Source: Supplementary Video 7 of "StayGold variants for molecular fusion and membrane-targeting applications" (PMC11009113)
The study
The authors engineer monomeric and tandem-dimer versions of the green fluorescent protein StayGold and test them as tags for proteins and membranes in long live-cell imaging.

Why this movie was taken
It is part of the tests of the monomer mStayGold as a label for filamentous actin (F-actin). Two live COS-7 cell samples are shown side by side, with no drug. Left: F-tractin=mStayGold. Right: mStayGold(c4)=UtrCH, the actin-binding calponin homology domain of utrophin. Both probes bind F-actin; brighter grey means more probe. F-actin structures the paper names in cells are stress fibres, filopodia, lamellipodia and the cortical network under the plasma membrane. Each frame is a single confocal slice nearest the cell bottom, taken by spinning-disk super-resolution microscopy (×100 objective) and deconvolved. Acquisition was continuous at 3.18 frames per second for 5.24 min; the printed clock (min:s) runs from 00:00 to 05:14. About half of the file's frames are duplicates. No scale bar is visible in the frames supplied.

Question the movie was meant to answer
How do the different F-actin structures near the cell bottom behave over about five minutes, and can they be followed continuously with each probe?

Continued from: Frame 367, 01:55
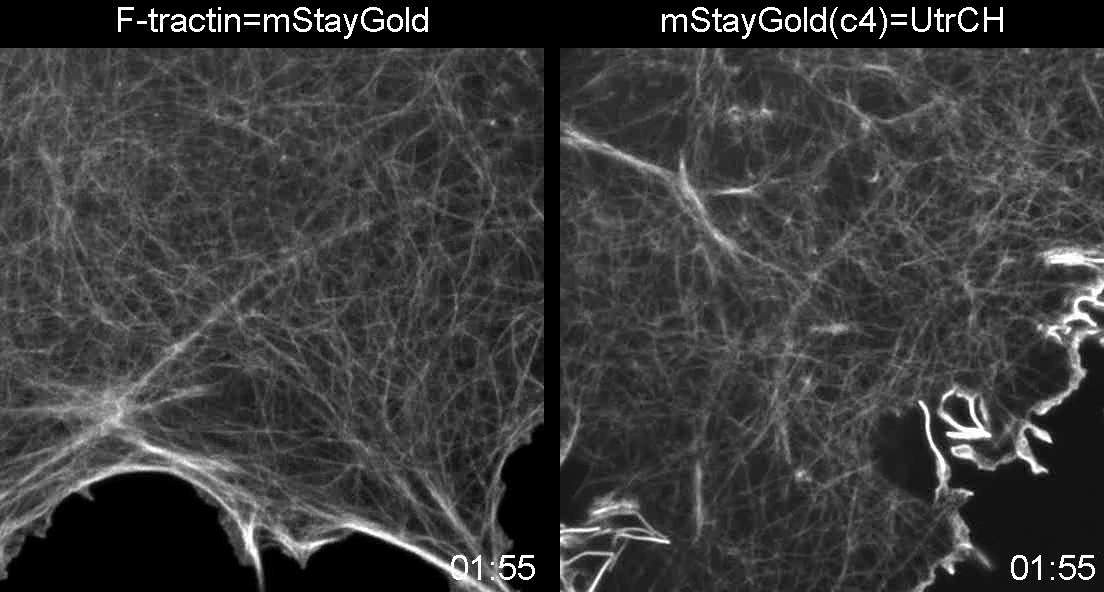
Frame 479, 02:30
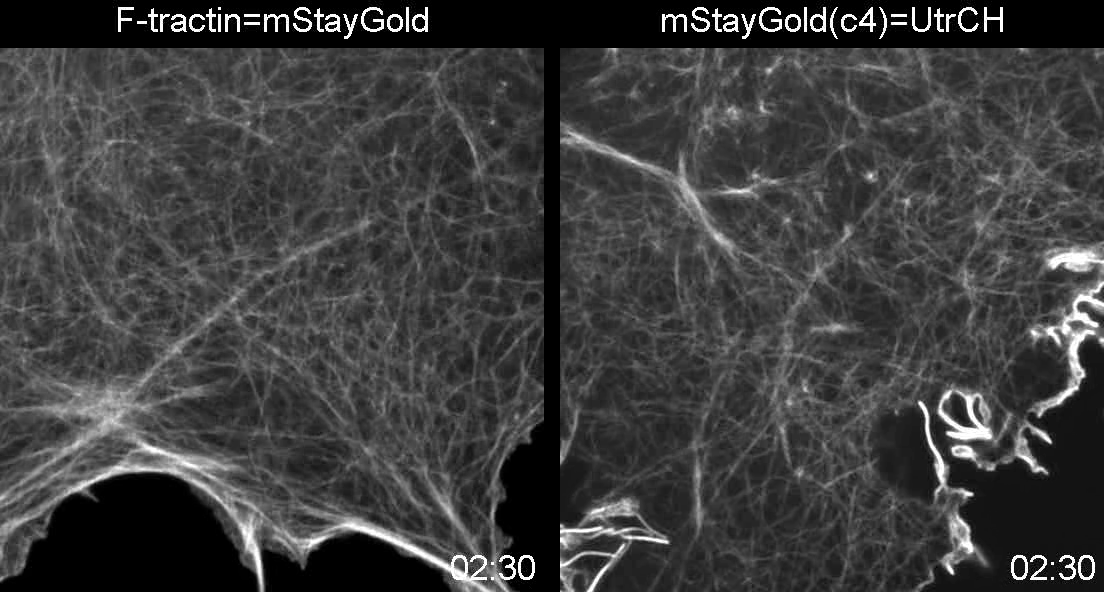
The UtrCH cell gathers part of its loose cortical mesh more tightly along an oblique strand over these 35 s. A track below the fork, faintly present since the start, becomes more continuous from about 02:12, and by 02:30 it carries a bright spot along its length. Filament alignment by crosslinkers or myosin II could produce this, though neither is labelled. The fork's thin outer arm, which led toward this strand, is now much fainter. The star-like focus behind the edge brightens by about 02:00, then loses its bright centre, consistent with short-lived local actin assembly. The hook-shaped structure condenses into a compact spot, so it was not a stable bundle. The short bundle beside the fork looks more branched. The loop's inner fingers shift and curve while the fork and mesh-poor patch persist.

In the F-tractin cell, the long fibre keeps its gentle bend and link to the node while the fine mesh loses about half of its pattern, so the bundle outlasts its neighbours. The node looks broader and less compact, but a focus shift could explain this. The arcs hold while the hooked point changes only slightly.

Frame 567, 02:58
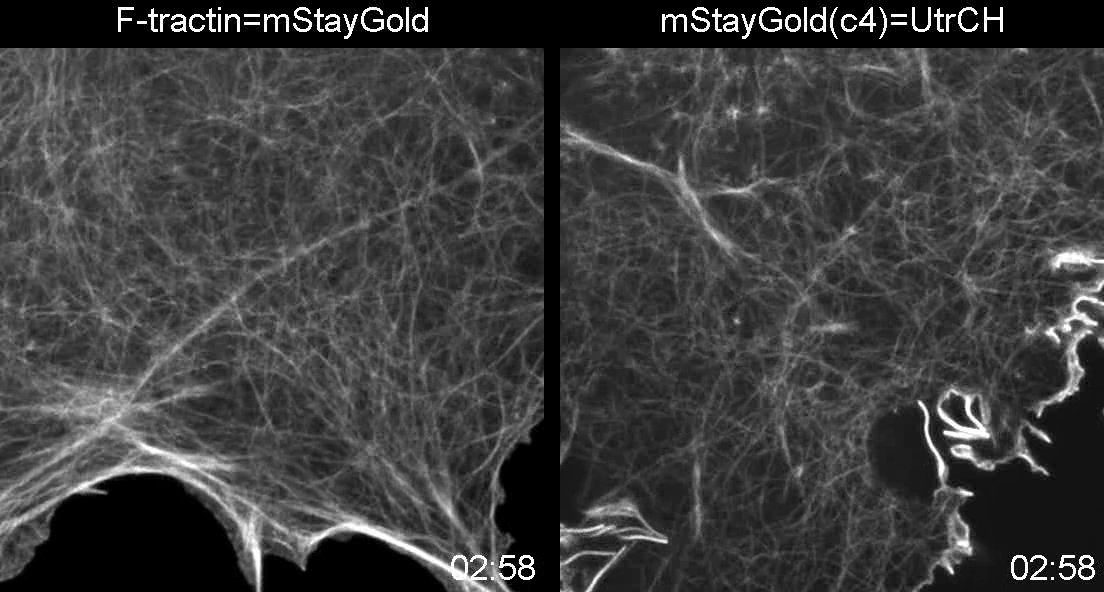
The F-tractin cell's long fibre gains a faint continuation beyond its blunt outer tip. Until about 02:44 its signal breaks off partway into the mesh; by 02:58 a thin line continues along the same course, through a star-like focus, to a short oblique bundle well beyond that point. This appears over about 10 s as the fine mesh slowly sharpens, so the outer part probably moved into the slice, although filaments may also have aligned there. It fits a distant anchorage, but the tip itself has not moved. The node and arcs hold position.

In the UtrCH cell, the strand below the fork persists with little loss of contrast, so the bundling lasts at least half a minute. Its bright spot keeps brightening until about 02:50 and is only starting to fade at 02:58, suggesting continued local gathering of actin. The mesh-poor patch becomes slightly wider, perhaps as cortical filaments withdraw from its border, although small focus changes also alter that border. The loop's fingers shift little, the short bundle beside the fork looks smoother, and star-like foci keep changing behind it.

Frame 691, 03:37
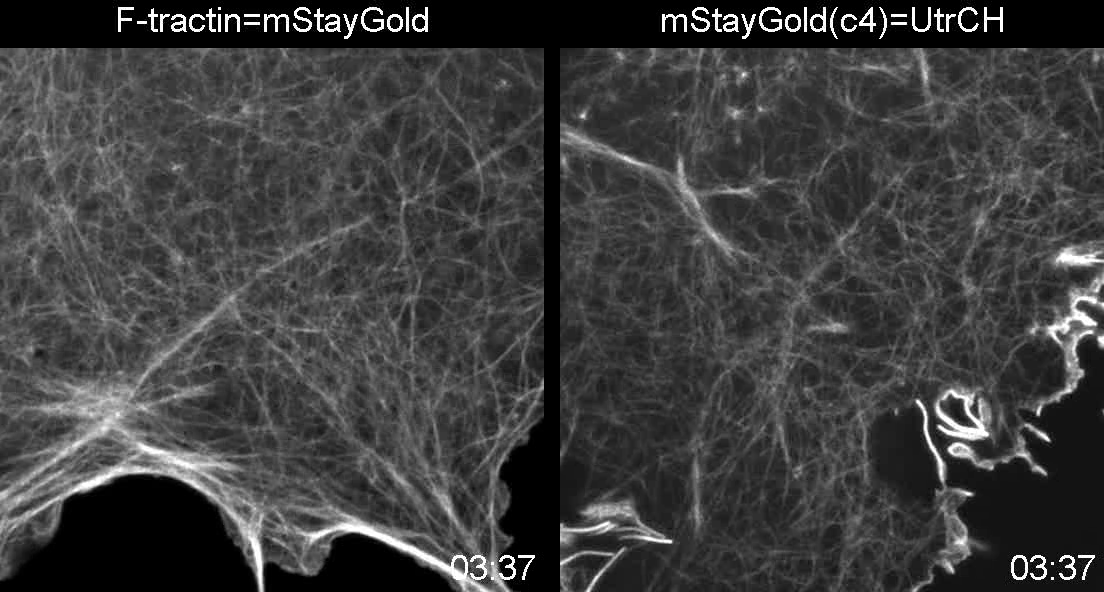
The F-tractin cell pushes out new edge at the hooked point. From about 02:58 a thin sheet grows on both sides of its small tip, and by 03:37 it fills the notch toward the spike and bulges over the end of the neighbouring arc. Steady growth with a smooth, convex outline suggests a branched-actin lamellipodium, advancing beside arcs that hold. The long fibre stays clear from the node to its usual blunt tip. Only the faint continuation beyond a star-like focus fades, while a segment farther along the same course remains; loss from the slice or local loss of filaments are both possible. The fibre keeps creeping sideways, away from the margin, without losing its bend.

In the UtrCH cell, the oblique strand persists along the same course, fainter near 03:08 and clearer again by 03:17, while the bright spot on it fades. The loop's inner fingers merge into a simpler outline, as a pliable fold might. Between the loop and the edge, a small area loses mesh and gains a curved filament along its border, perhaps through local disassembly or mesh being drawn aside. The fork and larger mesh-poor patch persist.

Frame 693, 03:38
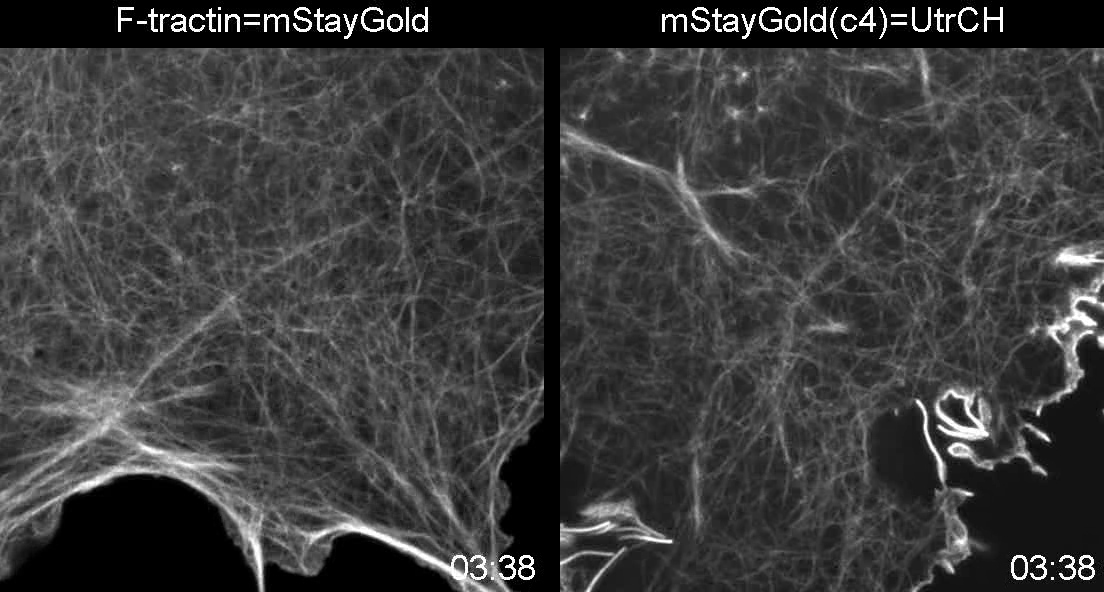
Neither cell visibly reorganises its actin over this second; the F-tractin cell's long fibre has probably slipped partly out of the optical slice again. It dims by about a fifth to a quarter along its whole length without changing course. The stretch beyond the small branch point midway along it, already faint, becomes hard to separate from the mesh, while the inner part can still be traced to the node, which softens too. Fine filaments around the fibre stay visible, as at 01:35 and 01:55, and a bundle is unlikely to come apart this fast.

The isolated segment farther along the same course is still present. Since a focus shift alone can hide so much of the fibre, the missing continuation between its tip and that segment is weak evidence for filament loss. The marginal arcs and the new sheet at the hooked point hold their shape.

In the UtrCH cell, the fork, oblique strand, loop and mesh-poor patch do not measurably change.

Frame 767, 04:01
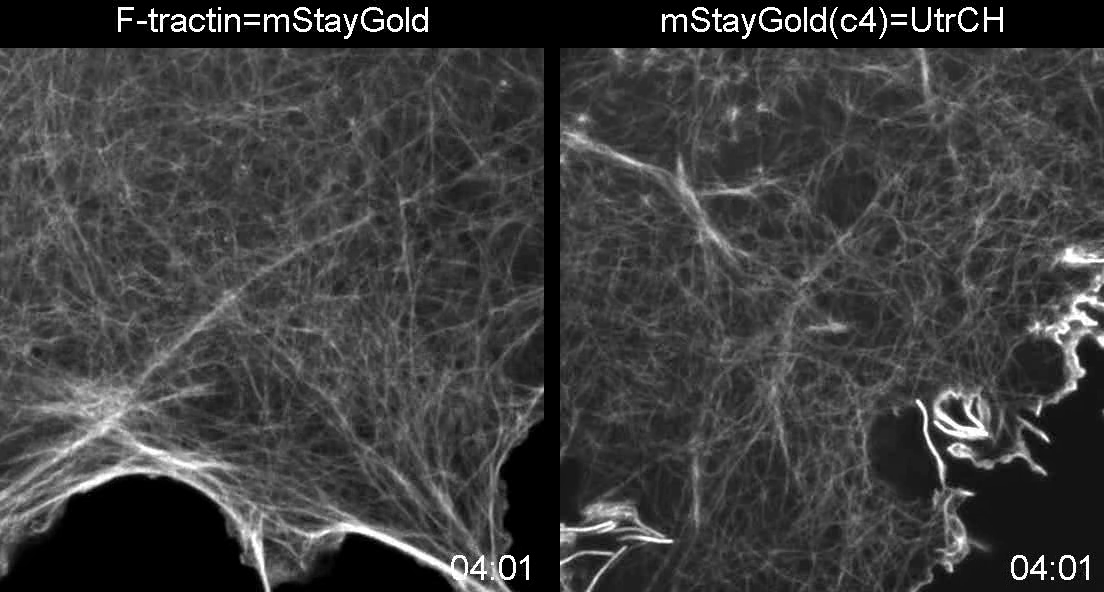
The F-tractin cell's sheet at the hooked point keeps spreading until about 03:50, reaching the side of the spike. Its arc-side edge then blurs and shrinks back by 04:01, so the protrusion is probably lifting off the ventral plane as a ruffle or withdrawing there, while the part against the spike stays. The long fibre slowly regains clarity after its dip at 03:38, along the same gently bent course and past its midway branch point, which fits a slow return into the slice. It ends at its usual blunt tip, short of the faint segment farther along, so continuity there remains unproven. The node and arcs hold while part of the fine mesh rearranges.

In the UtrCH cell, the fine mesh loosens in places. Openings between the short bundle and the oblique strand and beside the curled edge become clearer, while filaments around them look more gathered, probably through local disassembly combined with bundling or myosin-driven sliding. The folded loop again shows several inner fingers, so its simplification at 03:37 was temporary. The fork and large mesh-poor patch persist, and the star-like foci weaken.

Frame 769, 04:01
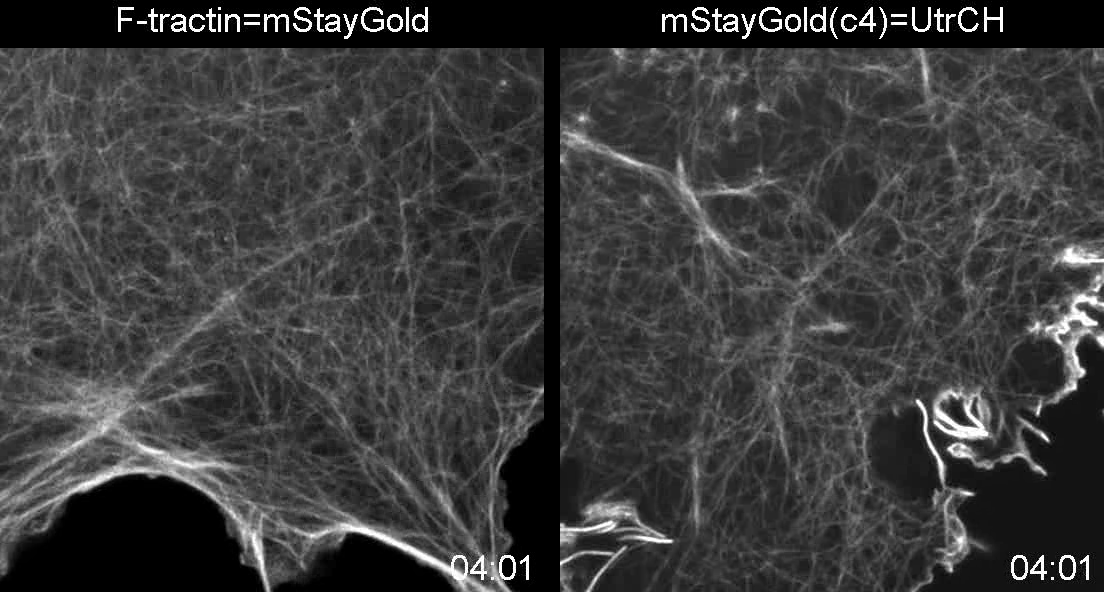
Neither cell remodels its actin within this second. The F-tractin cell's long fibre softens and dims along its length, including where it leaves the node, but it keeps its course, its gentle bend and its midway branch point. The node and the faint segment farther out dim with it, while most neighbouring fine filaments stay recognisable in the same places. Filaments are unlikely to leave so much of a bundle at once this quickly, so the fibre has probably slipped slightly out of the optical slice, as at 01:35, 01:55 and 03:38. The repeated selective fading fits a bundle lying at a slightly different height from the fine ventral cortex.

The marginal arcs and the reduced web at the hooked point hold their shape, giving no sign of a change in tension. In the UtrCH cell, the fork, oblique strand, folded loop and mesh openings are unchanged, so the openings noted over the last interval are not momentary flicker.

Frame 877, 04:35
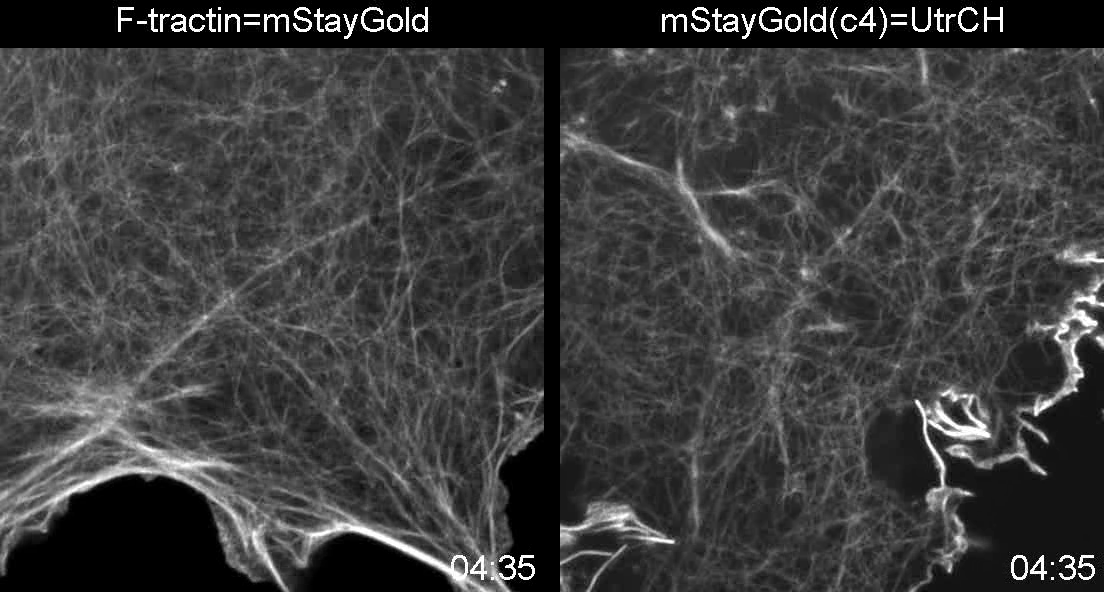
The F-tractin cell keeps its tensed bundles while moving its protrusion to a new site. From shortly after 04:01 a thin, ruffled sheet grows steadily on the large arc's side of the spike, while the older web at the hooked point shrinks; from about 04:20 a small frill also grows on the neighbouring margin. Both new sheets are probably branched-actin protrusions, so the withdrawal noted at 04:01 was local. The spike leans toward the hooked point and bends near its base, perhaps pushed aside by the growing sheet. The long fibre sharpens again, but a gap still separates its blunt tip from the star-like focus and the segment beyond.

In the UtrCH cell, the oblique strand becomes uneven. From about 04:14 a compact focus brightens on it, the stretch on its outer side stays bundled, and the other side loosens, perhaps because filaments gather into the focus or disassemble. The small oval beneath the folded loop narrows toward a strip from about 04:15, and the loop's inner bars now reach the long curved rim beside it, as a pliable fold pressed sideways might. The fork and mesh-poor patch persist.

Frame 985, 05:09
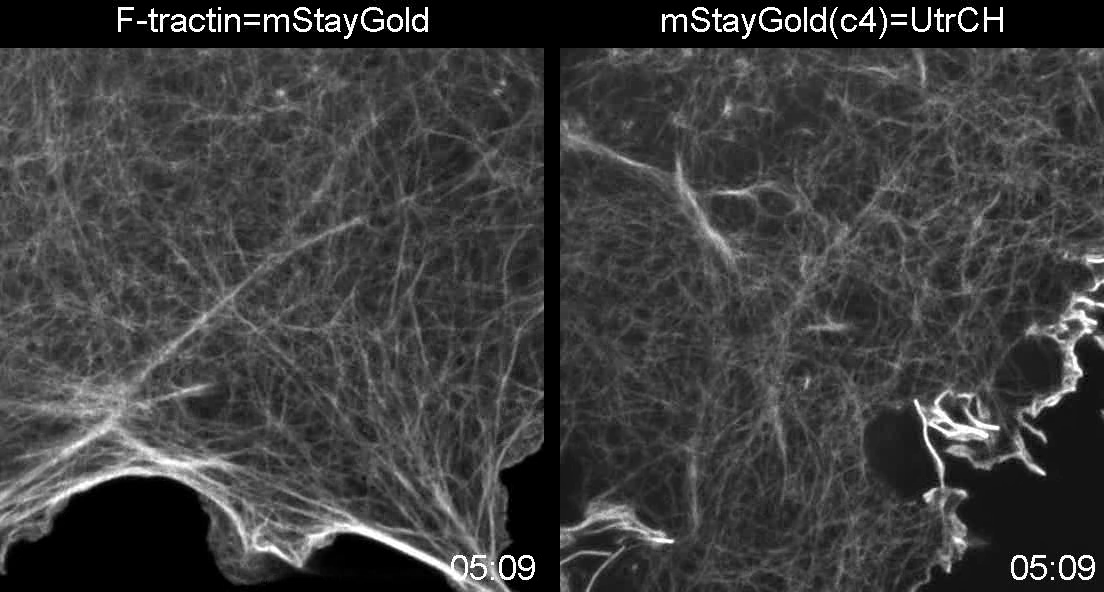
The F-tractin cell's margin advances locally while its main bundles hold. On the large arc's side of the spike, the thin sheet widens until about 05:00, adding roughly two thirds to its area, and curls around the spike's base. The base kinks sharply by about 04:44 and the shaft swings across to the hooked point. Its outer end then fades, and by 05:09 only a short zigzag remains, ending at that point. The spike has probably lost an attachment, then buckled or retracted as branched actin pushed the membrane forward, though its tip may instead have lifted out of the slice. The web between spike and hooked point is lost from about 04:51, so protrusion at one flank accompanies withdrawal at the other. The frill on the neighbouring margin widens into a smoother sheet. The large arc, node and long fibre persist, showing that edge growth does not require dismantling the tensed bundles.

In the UtrCH cell, the compact focus on the oblique strand elongates and fades by about 05:09, leaving a broader band of loosely aligned filaments along the same track. The mesh-poor area between loop and edge keeps a rounded, filament-lined border. The loop's fingers rearrange, and one bar ends up jutting past it. The fork persists without its thin outer arm, while its side bundle curves around an opening.

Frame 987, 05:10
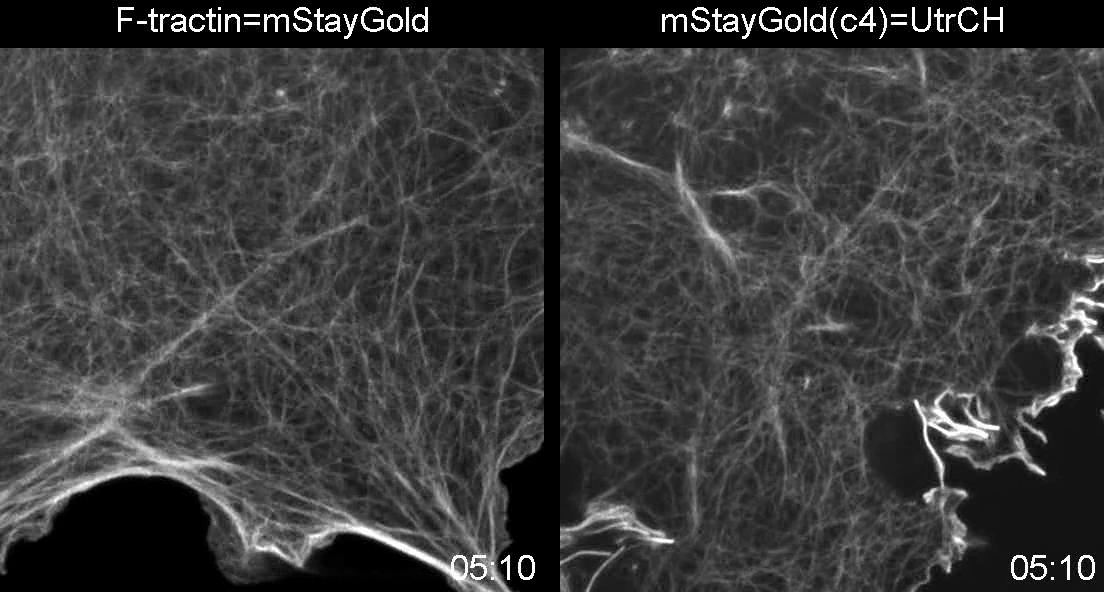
Neither cell visibly remodels its actin over this second; the F-tractin cell's long fibre has probably slipped slightly out of the optical slice again. It dims and frays in appearance from the node to beyond its midway branch point, yet keeps its course and gentle bend, and the node softens with it. The fine filaments around it remain recognisable, as in the earlier brief fadings, so rapid loss of filaments from the bundle is unlikely.

A short bundle that projects from near the node and ends bluntly in the mesh stays crisp while the long fibre fades. It therefore probably lies closer to the ventral membrane, and its tip could sit at an adhesion, although adhesions are not labelled. The marginal arcs, the spread sheet and the zigzag bundle behind it hold their shape, so the recent edge advance is not measurable here.

In the UtrCH cell, the fork, the loose oblique band, the folded loop with its jutting bar and the mesh-poor areas are unchanged.

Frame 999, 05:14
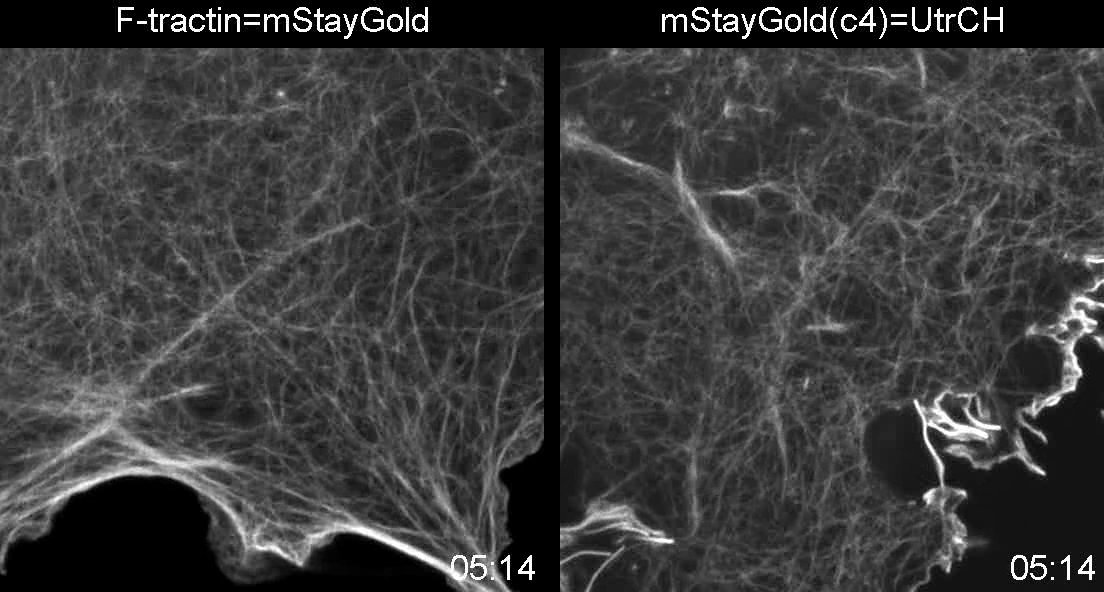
Neither cell clearly reorganises its actin over these last 4 s. In the F-tractin cell, the long fibre stays at its dimmed level, with the same course and bend, and no recovery beyond a few per cent. Its outer end stops just short of a star-like focus that lasts throughout, and fine filaments around that focus shift only slightly. The arcs and the zigzag bundle hold, while the spread sheet looks fainter, perhaps because it has begun to lift from the slice. In the UtrCH cell, the fork, folded loop, curled edge and rounded mesh-poor area persist.

Over the whole movie, stress-fibre-like bundles and arcs persist for minutes, although the long fibre creeps sideways by about twice its own width. Edge sheets and folds change over tens of seconds. The cortical mesh loses half of its pattern in about 30 to 60 s in the F-tractin cell and in nearly two minutes in the UtrCH cell. Both probes allow the larger structures to be followed continuously, whereas single fine filaments are soon lost. With one differently shaped region per probe, the movie cannot show whether either probe alters turnover.

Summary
Actin in these COS-7 cells is organised into structures with different lifetimes. From other work, filaments assemble and disassemble continuously, while crosslinking, myosin tension and anchorage can make bundles last. Here, the fine ventral mesh loses half of its pattern in about 30 to 60 s in the F-tractin cell, but takes nearly two minutes in the UtrCH cell. The F-tractin cell's marginal arcs, node and long fibre last all five minutes, as do the thick part of the UtrCH cell's fork and a short, isolated bar below it. The fork's thin outer arm fades gradually and is gone by the end. The long fibre's abrupt fadings (for example 01:24, 01:55) leave its course unchanged and affect it more than the surrounding mesh, so focus shifts on a bundle lying at a different height explain them better than disassembly. The fibre is not static, however: it slides sideways away from the margin, fastest at 00:44 to 00:52, by about twice its width in all.

Edges change at intermediate speed, and the F-tractin cell's protrusion moves between sites. The arm of the hooked point folds into the neighbouring arc by 01:54. A sheet then grows around that point from about 02:58 to 03:50 and later withdraws, while another spreads on the far side of the spike from shortly after 04:01 to about 05:00, both probably through branched actin assembly. In the UtrCH cell, the actin-rich loop buckles into folds from 00:37 onward, an oblique strand persists while its contrast rises and falls, and a rounded mesh-poor area becomes clearer near the edge.

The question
The movie answers the question partly. Both probes keep bundles and edge structures traceable from 00:00 to 05:14 without severe loss of signal: compare the arcs and node, or the fork and curled edge, at 00:00, 01:24, 04:01 and 05:14. Sheet growth is clear at the hooked point between 02:58 and 03:37, and beside the spike between 04:01 and 05:09. Mesh remodelling is also clear, but single fine filaments cannot be followed for long. The long fibre's signal is interrupted in places, because one thin slice cannot separate focus shifts from filament loss. Filopodia are not securely identified. With one region per probe and no unlabelled comparison, neither probe's effect on actin dynamics can be judged; F-tractin has been reported to bundle actin at high expression (PMC11809415), so the difference between these two cells should not be read as a neutral comparison.

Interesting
The F-tractin cell's spike runs outward at 04:01, kinks at its base by 04:44, swings across to the hooked point and is a short zigzag beside a spread sheet by 05:09. It may have buckled after losing an attachment, letting the membrane advance. The change is clear; the cause is uncertain. Imaging paxillin and myosin II alongside actin, cutting the bundle by laser, and inhibiting Arp2/3 would test this.

The UtrCH cell's mesh-poor area beside the loop persists and widens slightly, and a second rounded area becomes distinct nearer the edge (04:01, 05:14). Vacuoles pressing on the cortex, lifted membrane or openings through the cell could each explain them. I am confident of the rounding of the second area but not of its identity. A membrane marker, z-stacks and interference reflection imaging would distinguish these.

The oblique strand stays on one track throughout (clear at 04:01, loose at 05:14) and gathers transient bright foci (near 02:50 and 04:30), suggesting lasting anchors or local pulses of contraction or assembly. Confidence is moderate for the lasting track, lower for its changes in strength, which partly follow focus, and low for mechanism. Longer imaging with myosin II and adhesion markers, with and without blebbistatin, would test it.

